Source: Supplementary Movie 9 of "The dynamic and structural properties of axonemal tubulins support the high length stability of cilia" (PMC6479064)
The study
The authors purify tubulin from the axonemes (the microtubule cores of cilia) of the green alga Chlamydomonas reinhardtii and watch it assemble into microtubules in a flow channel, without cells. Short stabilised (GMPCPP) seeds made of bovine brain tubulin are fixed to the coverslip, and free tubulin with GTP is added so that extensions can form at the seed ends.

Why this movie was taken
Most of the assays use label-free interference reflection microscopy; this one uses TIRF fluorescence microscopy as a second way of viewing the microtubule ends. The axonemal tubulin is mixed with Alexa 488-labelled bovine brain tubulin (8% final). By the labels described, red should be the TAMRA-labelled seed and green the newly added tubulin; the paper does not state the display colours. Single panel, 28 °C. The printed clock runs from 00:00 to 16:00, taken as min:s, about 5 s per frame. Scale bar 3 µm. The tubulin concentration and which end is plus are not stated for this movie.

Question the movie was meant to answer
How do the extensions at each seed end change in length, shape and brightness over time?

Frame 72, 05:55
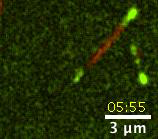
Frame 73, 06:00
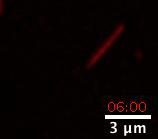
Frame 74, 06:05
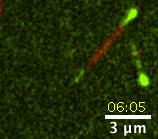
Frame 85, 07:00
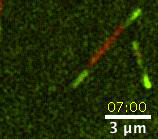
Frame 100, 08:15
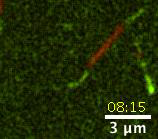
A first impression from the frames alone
Tubulin mass on an extension rises and falls without a matching change in length. Seen: shafts and tips fill within one or two frames (06:20) or empty over tens of seconds (10:00-10:10, 12:55-13:50) while the outermost detectable point stays put or creeps at about 0.15-0.4 µm/min. Different structures change in opposite directions at the same time. Established: a closed microtubule gains and loses subunits mainly at its ends, so mass should follow length. Inference: a thin, partial lattice persists while oligomers or side protofilaments bind and leave along it. Height changes in the TIRF field are the main rival explanation.

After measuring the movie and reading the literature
Microtubule dimming may be dye bleaching, not loss
Microtubule extensions in this fluorescence movie brighten in bursts and then dim without changing length; the bursts match growth along thin existing extensions that the paper already reports, while the dimming looks mostly like bleaching of the dye, which nobody has tested here.

What limits this report comes first: no bleaching control and no second TIRF depth are available, so the cause of the dimming is untested, and fades do not share one rate as simple bleaching would require.

What is seen is solid. Brightness on extensions changes without a matching change in length. Two fills with the tip nearly still occur on the lower extension, at 06:15-06:20 and 09:05-09:30. Emptyings are much more common: about 30 events on four structures in this movie and 9 on one extension of Movie 10; 74 of 80 bin-episodes are gradual and 6 abrupt. Background and seed stay flat and neighbours change in opposite directions, so focus and laser are out. Against a strict version, mass and apparent tip do correlate over 50 s windows, and the lower tip reads shorter as it fades.

The filling half is the paper's own biology. In label-free Movie 5 a dim segment fills along its length and then extends fast. Fig. 4f shows this, and the model in Fig. 5 draws thin curved protofilaments as templates, with a few left behind at catastrophe. The 06:20 fill alone could be an extension settling onto the glass.

The emptying half is where I part from the first reader. The same detector applied to label-free movies finds 1 retained episode in 45 bin-minutes on Movie 5's upper extension and none on Movie 1's upper region, against 80 in 153 bin-minutes of TIRF. In Movie 10 a newly laid segment fades at all nine positions together, without a travelling front. In the main movie a microtubule that appears already bright at 11:50 starts fading at once. TIRF shows bright tips and dim bases; IRM shows the reverse. Brightness therefore probably records age of tubulin as well as protofilament number. I put bleaching as the main cause at 0.65. Real loss contributes: Movie 5 has one brief and one slower label-free loss, the lower extension fades faster than its neighbours, and a few drops are abrupt. Height change explains flickers but not a base beside the anchored seed emptying while outer lattice stays bright.

One loose end: on one extension old dim shaft holds for about seven minutes, while on another it disappears.

Curved or incomplete ends that become complete are known with CLASP2 and kinesin-5, and a repair paper notes the same mix of bleaching and dimer loss. Verdict: real observation, filling already in the source, emptying probably a dye effect. The remaining lesson, limited to Movies 9 and 10, is that their brightness should not be read as protofilament number without a bleaching measurement.

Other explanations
1. Side protofilaments or oligomers leaving a persistent thin lattice as main cause of emptying: 0.2. For: unequal rates, plateaus, 6 of 80 abrupt bin-episodes, Movie 5 frames 80-82 partial loss (71 to 25 in 10 s, recovered by frame 84; the detector missed it, so the IRM count is a lower bound) and Movie 5's 60 s loss. Against: rare in IRM, common in TIRF. 2. Height change in the TIRF field as main cause: 0.1. For: free extensions, the dip and recovery at frames 121-125; it could also produce the 76-77 fill. Three of the six abrupt episodes lie on the curved tail at frames 186-187, which can move off the fixed line. Against: base by the fixed seed empties while outer lattice stays bright (frames 116-150). Untested: no second depth. 3. Focus, laser, scaling: below 0.02, since background and seed are constant and changes are opposite in sign. 4. Loss and regrowth between frames: 0.03; the neighbour's complete loss at frames 141-142 is the visible positive case and shortens the extension.

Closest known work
PMC6479064 (source, opened): nearest; reports filling along and partial loss on stable axonemal protofilaments by IRM; leaves the TIRF fading unquantified. PMC6035287 (opened, passages): nearest other paper; lagging protofilaments give a dimmer, curled stretch later repaired to a complete tube, with CLASP2 and EB3; here no added proteins. PMC4600729 (opened, passages): kinesin-5 curved plus ends that straighten and zip up; different agent. PMC7280784 (opened, passages): lattice repair; states that low tubulin signal at laser-damaged sites likely mixes photobleaching and dimer loss, the same ambiguity as here. PMC8713758: search result only. What is left as new: only a caution about reading TIRF Movies 9 and 10, and one unexplained steady dim shaft.

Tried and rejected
A single bleaching time: failed. Plateau fits: often 11-44 units left, but amplitude, rate and plateau trade off. Pooled decay rates (medians 0.0043-0.0071 per s): broad, mixed with growth. Movie 6: contrast drift. An earlier reading that Movie 10 repeats the retained-tip fill is withdrawn: its brightening at frames 142-148 is fast lengthening, after the former dim remnant had faded. IRM detector uses a lower threshold relative to full shaft, a 3-frame median, and includes seed lattice in some regions. Its one retained hit in bovine Movie 2 ends at the catastrophe (frame 95), at the border of the stable part.

